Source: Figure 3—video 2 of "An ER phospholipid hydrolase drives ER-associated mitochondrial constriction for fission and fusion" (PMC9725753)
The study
The authors ask how the endoplasmic reticulum (ER) influences mitochondrial fission and fusion in human cells, and test whether ABHD16A, an ER membrane protein with a phospholipid hydrolase domain, plays a part.

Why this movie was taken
It is the knockdown condition of a set of three; the companions are a control siRNA cell (video 1) and a knockdown cell with siRNA-resistant ABHD16A added back (video 3). A live U-2 OS cell treated with ABHD16A siRNA expresses mMAPLE-OMP25, a photoconvertible label on the outer mitochondrial membrane. Green is the native label; magenta is label converted by 405 nm light aimed at a single mitochondrion. Mixing of converted label between two mitochondria is scored as fusion, and separation of label as fission. Single panel, Airyscan confocal, 63x objective; 5 min movie, one image every 5 s. No clock or scale bar is visible in the frames supplied, and the moment of the 405 nm pulse within the file is not stated.

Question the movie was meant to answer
In a cell treated with ABHD16A siRNA, does the photoconverted mitochondrion exchange label with others or divide during the movie, and if so when and where?

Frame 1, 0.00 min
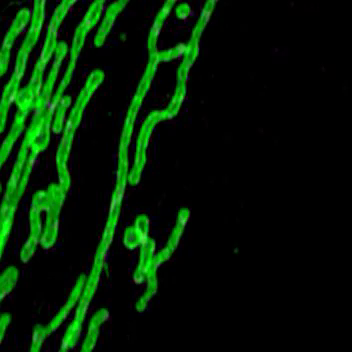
The outer membranes of this U-2 OS cell's mitochondria carry mMAPLE-OMP25, so each organelle appears as a hollow tube with a labelled rim. Mitochondria normally keep remodelling: mitofusins on the outer membrane and OPA1 on the inner membrane join them, while the dynamin-family protein DRP1 constricts and divides them. In other work, both events occur preferentially where ER tubules cross the mitochondrion. The ER protein ABHD16A has a phospholipid hydrolase domain and might alter the membrane lipids at those contacts, and here siRNA targets it. Because OMP25 is anchored in the membrane and can diffuse along it, label converted on one mitochondrion should spread through any outer membrane continuous with it, and reach a neighbour only if the two fuse.

The network seems not to have been converted yet: native label dominates everywhere, and the scattered traces of converted signal mark no single organelle. Many mitochondria are long and roughly parallel, one running most of the height of the field, with a few branches, a bridge between two tubules and some short or rounded pieces. That elongation would fit reduced fission, but one frame without its control cannot show rates. Touching or crossing tubules, especially in the crowded region, may merely overlap; label exchange will be the test of continuity.

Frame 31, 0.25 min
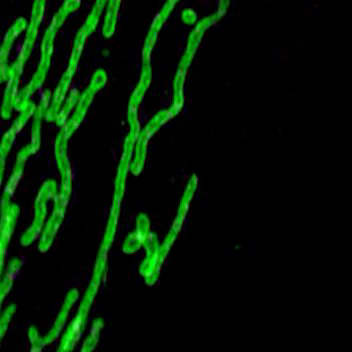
The mitochondria are being moved and reshaped within seconds, but none yet carries a distinct pool of converted label, so fusion cannot be scored. The bridge described earlier now looks like a side branch of the long mitochondrion: within 5 s its tip was free of the neighbour, and it then shortened and vanished into its parent by 0.25 min. That could be a brief contact ending or a thin connection dividing; without converted label, the two cannot be told apart. The branch's absorption probably reflects membrane tension relaxing once nothing held its tip.

Near the cell edge, one mitochondrion's outer tip advances while its opposite end draws in toward the cluster, suggesting that it is sliding, probably pulled by microtubule motors, rather than growing. The crowded tubules spread apart to reveal separate ends, so at least some of their apparent junctions were overlaps. The two long mitochondria now touch lower down, but contact alone does not show fusion.

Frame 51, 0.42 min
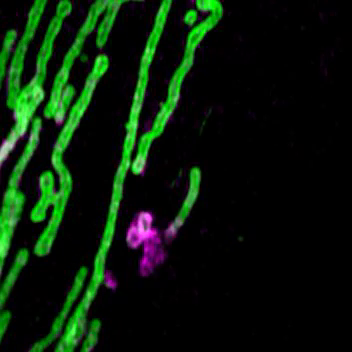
The converted outer-membrane pool now exists: the 405 nm pulse fell between 0.34 and 0.42 min on the short, looped cluster near the cell edge, so the fusion and fission test starts here. The cluster was hit unevenly: its upper loops keep about a quarter of their signal as native label while its tail has almost none, so OMP25 has not yet spread along it. The slender mitochondrion beside it is converted only at its inner end, grading into native label toward its outer tip. That end overlapped the cluster before the pulse, so it was probably hit directly, and this first frame cannot count as fusion.

A small converted patch lies against the long mitochondrion, where a faint labelled thread already sat at 0.34 min. The long mitochondrion itself stays native, so they are adjacent without visible exchange. Mixed signal in a tubule of the crowded region is far from the cluster and more likely reflects stray conversion than transfer.

The two long mitochondria parted where they had touched, favouring contact without lasting fusion.

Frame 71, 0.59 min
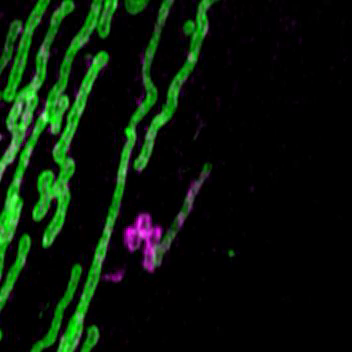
Both converted organelles are now mixing their own outer membranes. The slender mitochondrion's converted end and native outer stretch are nearly blended by 0.51 min and even along its length by 0.59 min, so OMP25 equilibrates over that distance in 5–10 s. In the cluster, the loops lose native label while the tail gains a faint native outline, so loops and tail probably share one continuous outer membrane: a single folded mitochondrion rather than several lying together.

That fast mixing makes the contact between the two informative. The slender one's inner end lies alongside the cluster, yet the cluster's native label is only redistributed, without the obvious net gain an open connection should have delivered, so they appear apposed rather than fused. The small converted patch also moves off the long mitochondrion without visible exchange.

In the crowded region, a tubule's tip advances to meet another by 0.51 min and stays there, a possible fusion that two native labels cannot confirm. The long mitochondrion buckles above a small knob that barely moves, perhaps a tethered point resisting local force.

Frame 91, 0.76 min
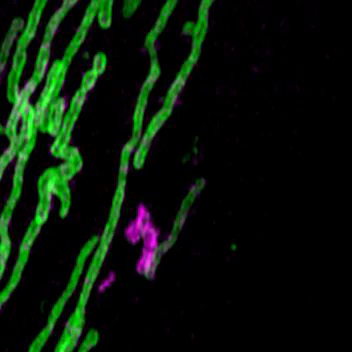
The converted cluster and the slender mitochondrion still keep separate outer membranes. The slender one bends and slides its inner end along the cluster, yet its mixed label stays dim and the cluster stays almost purely converted. With OMP25 mixing in seconds, some 20 s of contact without exchange argues strongly against outer-membrane fusion. The small converted patch also stays separate as it shifts.

Among the native mitochondria, the branched one swings a lower arm onto the tip of the tubule below: a gap at 0.68 min becomes end-to-end contact by 0.76 min. This could be docking or fusion, which two native labels cannot distinguish. Its opposite end narrows behind a bulbous tip and looks beaded by 0.76 min. That may be a fission site forming or tension-driven pearling; nothing has separated.

The long mitochondrion's knob has flattened into the tube while a bend remains nearby, so a fixed tether there now looks less certain.

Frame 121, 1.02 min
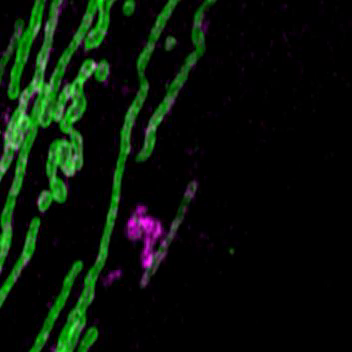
A native-labelled tubule below the crowded region comes apart. Its upper part coils and beads by 0.85 min and still looks connected at 0.93 min, but by 1.02 min a clear gap separates a rounded bead from the tubule's blunt tip. The break lies about where two ends docked by 0.76 min, so it may be that contact ending, or a brief fusion reversed by division, probably through DRP1; shared native label cannot separate these. The bulbous tip noted earlier on the branched mitochondrion is now almost pinched off, with separation unresolved. Near the upper edge, a small round mitochondrion, free at the start of the movie, leaves the outer long one it had been touching, so this is docking rather than division.

The converted cluster has neither divided nor fused visibly. The slender mitochondrion parts from it at 0.85 min, then slides back alongside while keeping its dim mixed label, which strengthens the reading of contact without fusion.

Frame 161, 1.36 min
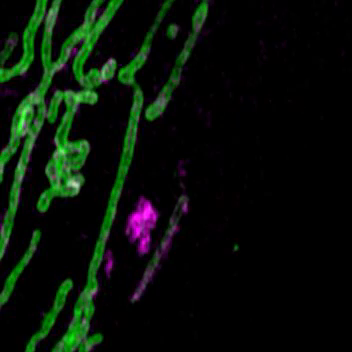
The slender mitochondrion has left the converted cluster without sharing its outer membrane. They still touch at 1.13 min, but a gap opens and is clear by 1.30 min, the cluster still almost purely converted and its neighbour still dim and mixed. The cluster draws its lower tail into a more compact knot without splitting. The small converted patch swings back beside the long mitochondrion, which stays native.

The branched mitochondrion's bulbous tip is free by 1.13 min and drifts to a neighbouring tubule by 1.36 min. Its earlier narrowing makes fission plausible, probably by DRP1. Below it, the gap between the bead and the lower tubule persists, so those two ends do not rejoin.

The long mitochondrion folds sharply at 1.30 min and narrows just below the fold, perhaps through slack or local pulling; it has not visibly divided. The outer long one withdraws its lower tip and thickens there, suggesting sliding or recoil.

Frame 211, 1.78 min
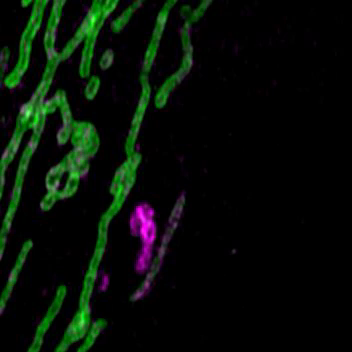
The native network keeps remodelling, and one tubule in the crowded region probably divides. Its hooked end folds at 1.50 min, the tubule straightens across the branched mitochondrion, and by 1.71 min it draws back, leaving a short piece behind. DRP1-mediated fission is plausible, but folding and overlap hide the cut, so the piece may already have been separate. It sits end to end with the earlier freed bulb at 1.71 min, then parts by 1.78 min, so no lasting fusion follows.

The long mitochondrion has not visibly divided at its narrowed fold: that bend opens, and by 1.64 min the tubule forms a loop lower down, as if slack had shifted along it. The branched mitochondrion's arched arm reaches a neighbouring tubule by 1.71 min, docking or fusing; shared native label cannot tell.

The converted cluster stretches its tail back toward the slender mitochondrion without splitting or sharing label, and the small converted patch also stays distinct.

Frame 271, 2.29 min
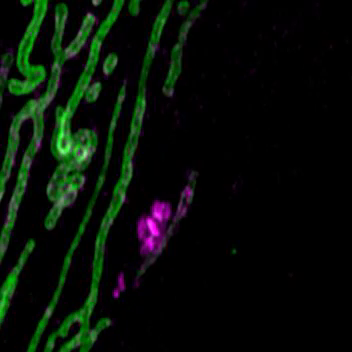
One native mitochondrion is rapidly drawn into a thin tube. From lower in the cell, its tip runs up beside the long mitochondrion in bursts, most steeply at 1.95–2.03 and 2.20–2.29 min. The tapered advancing end suggests pulling by a microtubule motor, probably a kinesin, faster than membrane can fill the tube; growth would be far too slow. The long mitochondrion meanwhile releases its loop and straightens by 2.12 min, still undivided.

In the crowded region, the coiled mitochondrion's arched arm parts from its neighbour by 1.86 min, so that contact was docking without lasting fusion. A thicker tubule then slides down and nests against the coil. Its tip outline remains visible, favouring overlap, but shared native label cannot exclude fusion.

The small converted patch meets the cluster's tail near 1.95 min and separates by 2.03 min; with both already converted, label cannot reveal exchange. The cluster compacts and again lies against the slender mitochondrion, which remains dim and mixed, so renewed contact still shows no clear fusion.

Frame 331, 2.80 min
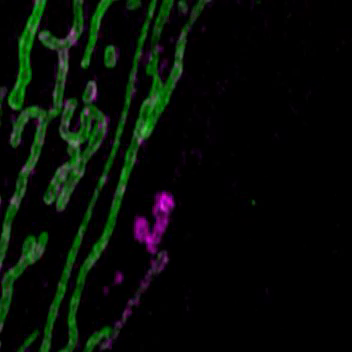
The slender mitochondrion slides away from the converted cluster toward the cell interior, giving the label test another partner. Its leading end reaches a native tubule by 2.63 min and stays at its tip through 2.80 min, but that tubule gains no obvious converted label. With OMP25 mixing in seconds, this favours docking over fusion, although the slender organelle's pool is dim enough to hide a small transfer. It is also stretched and beaded yet continuous, consistent with motor pulling. The cluster unfolds into a V, still converted and without a resolved split.

The thicker tubule withdraws from the coil, leaving a clear gap by 2.71 min, so their nesting was overlap or brief docking. The thin native tube runs out of view and then widens, probably as membrane fills in behind its tip. At 2.80 min the outer mitochondrion has slid down onto the long one; brighter signal there suggests overlap, but shared native label cannot exclude fusion.

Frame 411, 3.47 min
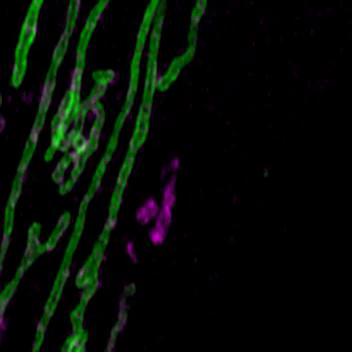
The slender mitochondrion probably fuses with the native tubule it had reached, giving this siRNA-treated cell its first clear label exchange. Between 2.88 and 3.05 min native label about doubles along the slender one, rising from about 29% to 51% of its signal, while the tubule's hooked end turns paler, gaining converted and losing native label. Nearby native tubules do not change. Exchange in both directions, reaching the slender one's far tip in about 10 s, fits outer-membrane fusion, presumably by mitofusins; overlap alone would not. The hook draws back as a separate tip by 3.22 min, so the connection was probably brief, as in the kiss-and-run events known in other cells (PMC3359327).

The cluster gains no native label, although the slender mitochondrion touches its tail until 3.36 min. It resolves into a short piece and a longer rod, clearly gapped by 3.47 min after a similar gap near 2.91 min closed again. Because its loops and tail mixed label just after the pulse, division is a good candidate.

In the crowded region, a branched tubule already continuous at 2.88 min splays into overlapping arms at 3.05 min and is smooth from 3.25 min, more likely absorbing side arms than newly fusing. A small oval mitochondrion joins the coil by 3.03 min and moves with it, a fusion candidate. The outer mitochondrion peels off the long one, so that overlap was not lasting fusion. The thinned native tube has thickened, consistent with membrane refilling it.

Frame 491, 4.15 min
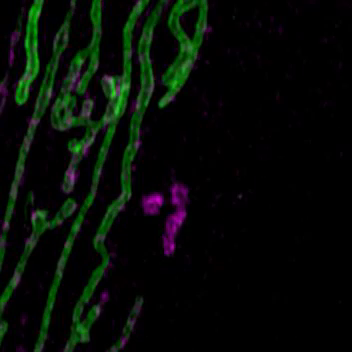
The two converted mitochondria now keep separate outer membranes. They lie close at 3.58–3.70 min, but from 3.81 min the gap widens as the short piece rounds into a small ring and the longer rod shows its hollow lumen. The parent cluster mixed its label as one membrane just after the pulse, so this lasting separation is probably fission, although its folds hid the cut. The rod also beads into three swellings at 3.81 min without separating, so narrowing alone does not commit it to dividing. Neither piece gains native label, while the slender mitochondrion keeps the larger native share it acquired. The small converted patch travels to the long mitochondrion's lower side branch, which stays native, so this looks like contact without fusion.

In the crowded region, the coil opens: its paired lower arms become one tail, and its upper arm reaches the inner long mitochondrion by 3.81 min and stays through 4.15 min. Docking or fusion would both fit. A second, free oval mitochondrion is clear of the coil's tip at 3.58 min and touches it by 3.70 min, which looks like docking; the oval that joined earlier stays part of the coil, so it remains a fusion candidate. Near the cell edge, a second native tubule, or a fold of the outer one, lies over it by 4.15 min.

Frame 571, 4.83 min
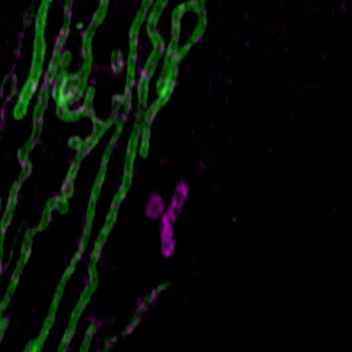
The converted ring and rod still share no outer membrane with native neighbours, since neither gains native label. The gap between them narrows again without clear rejoining. By 4.83 min the rod pinches at mid-length, with a lumen on either side, a possible fission site that has not separated. The slender mitochondrion extends a thin tip outward, beaded and with about half its signal native, as it has been since its exchange.

Near the edge, the outer mitochondrion slides onto its long neighbour by 4.26 min, and its free tip emerges beyond it at 4.83 min, so they crossed rather than fused end to end. The long mitochondrion's lower "side branch" is a separate piece by 4.38 min; it either divided off or had only been lying against it.

In the crowded region, the coil lowers an arm that contacts the adjacent branched tubule from 4.49 min, docking or fusing. The tail below it joins the next tubule at 4.49 min, shows a gap by 4.72 min, then closes again and looks like one tube through 4.83 min: repeated docking that may have ended in fusion. The free oval mitochondrion lets go of the coil's upper arm by 4.49 min, which fits docking without lasting fusion.

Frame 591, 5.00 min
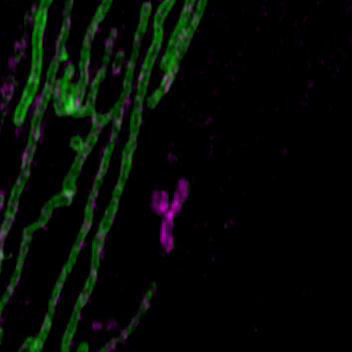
The movie ends with the converted ring and rod still sharing no label with native mitochondria. The ring closes against the rod at 4.92 min and still touches it at 5.00 min, but both carry converted label, so refusion cannot be tested. The rod's pinch looks almost broken at 4.92 min, then its halves meet again, leaving this division unproven. The slender mitochondrion pushes out a thin tip and draws it back within seconds, still mixed in the proportion it took on near 3 min. That exchange remains the best evidence for fusion here, and the earlier ring–rod split the best for fission.

The outer native mitochondrion opens its loop and withdraws its free tip from the long one, confirming they only crossed, probably pulled by motors or recoiling. In the crowded region, the coil, branched tubule and inner long mitochondrion now form smooth junctions, plausible fusions, but shared native label and only seconds of continuity cannot prove them. The fusion means this siRNA-treated cell can still join outer membranes; one cell cannot show ABHD16A's effect on rates.

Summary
Mitochondria in this siRNA-treated cell slide, bend, coil and touch constantly, probably pulled by microtubule motors, while most keep separate outer membranes. mMAPLE-OMP25 diffuses within a continuous outer membrane, so converted label reports which organelles are joined. The pulse fell between 0.34 and 0.42 min on a looped cluster near the cell edge and on the inner end of a slender mitochondrion beside it. Each evened out its own label within about 10 s, so the cluster was probably one folded mitochondrion.

The slender mitochondrion touched the cluster repeatedly without the two equalising. It then reached a native tubule by 2.63 min and exchanged label with it between 2.88 and 3.05 min. The cluster opened into a V near 2.80 min and resolved into a short piece and a rod by 3.47 min; these stayed apart from 3.81 min and touched again at 4.92–5.00 min. Native mitochondria docked and parted, with a probable fission of the freed bulb by 1.13 min. The long mitochondrion folded and straightened; its only candidate division was the lower side piece, separate by 4.38 min.

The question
Yes for exchange, by the partly converted slender mitochondrion. Its native share rose from about 29% to 51% between 2.88 and 3.05 min, along its whole length, while the native tubule's hooked end gained converted label and lost native label. This is probably fusion; the hook drew back by 3.22 min, so it may have been brief. The main converted cluster never exchanged: it stayed almost purely converted to 5.00 min, even where the slender mitochondrion lay against it. The slender one's first mixed label (0.42 min) most likely came from a partial direct hit.

Division is probable where the ring and rod part (3.47 min, lasting from 3.81 min), because the cluster's loops and tail had mixed label just after the pulse. Its folds hid the cut, so overlap of two converted mitochondria is not fully excluded. The rod's pinch at 4.83–5.00 min is unproven. Converted and native mitochondria also blend label within seconds in the companion control cell (from about 4.83 min), but one cell per condition cannot show ABHD16A's effect on rates.

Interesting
1. The slender mitochondrion fused with a native tubule soon after meeting it, yet never detectably with the cluster it touched for much of the first three minutes. A step after contact, such as mitofusin tethering or an ER-marked site, may decide which contacts fuse. I am confident in the exchange and in the lack of exchange with the cluster, not in the cause. Counting contacts per fusion in control, knockdown and rescue cells, with ER labelled, would test it.

2. A native mitochondrion was drawn into a thin tube (1.95–2.29 min), which later thickened. In other cells the kinesin KIF5B pulls out such tubules along microtubules (PMC7478960), and the same cause is plausible here; I am moderately sure. Acute kinesin inhibition or brief nocodazole, with a matrix marker, would test it.

3. The converted rod beaded at 3.81 min and narrowed almost to breaking at 4.92 min, then its halves met again. This could be a stalled constriction, tension-driven pearling or a twist; I have low confidence in choosing. Imaging tagged DRP1, ER and matrix together at faster rates, with matrix photobleaching across the neck, would separate these.

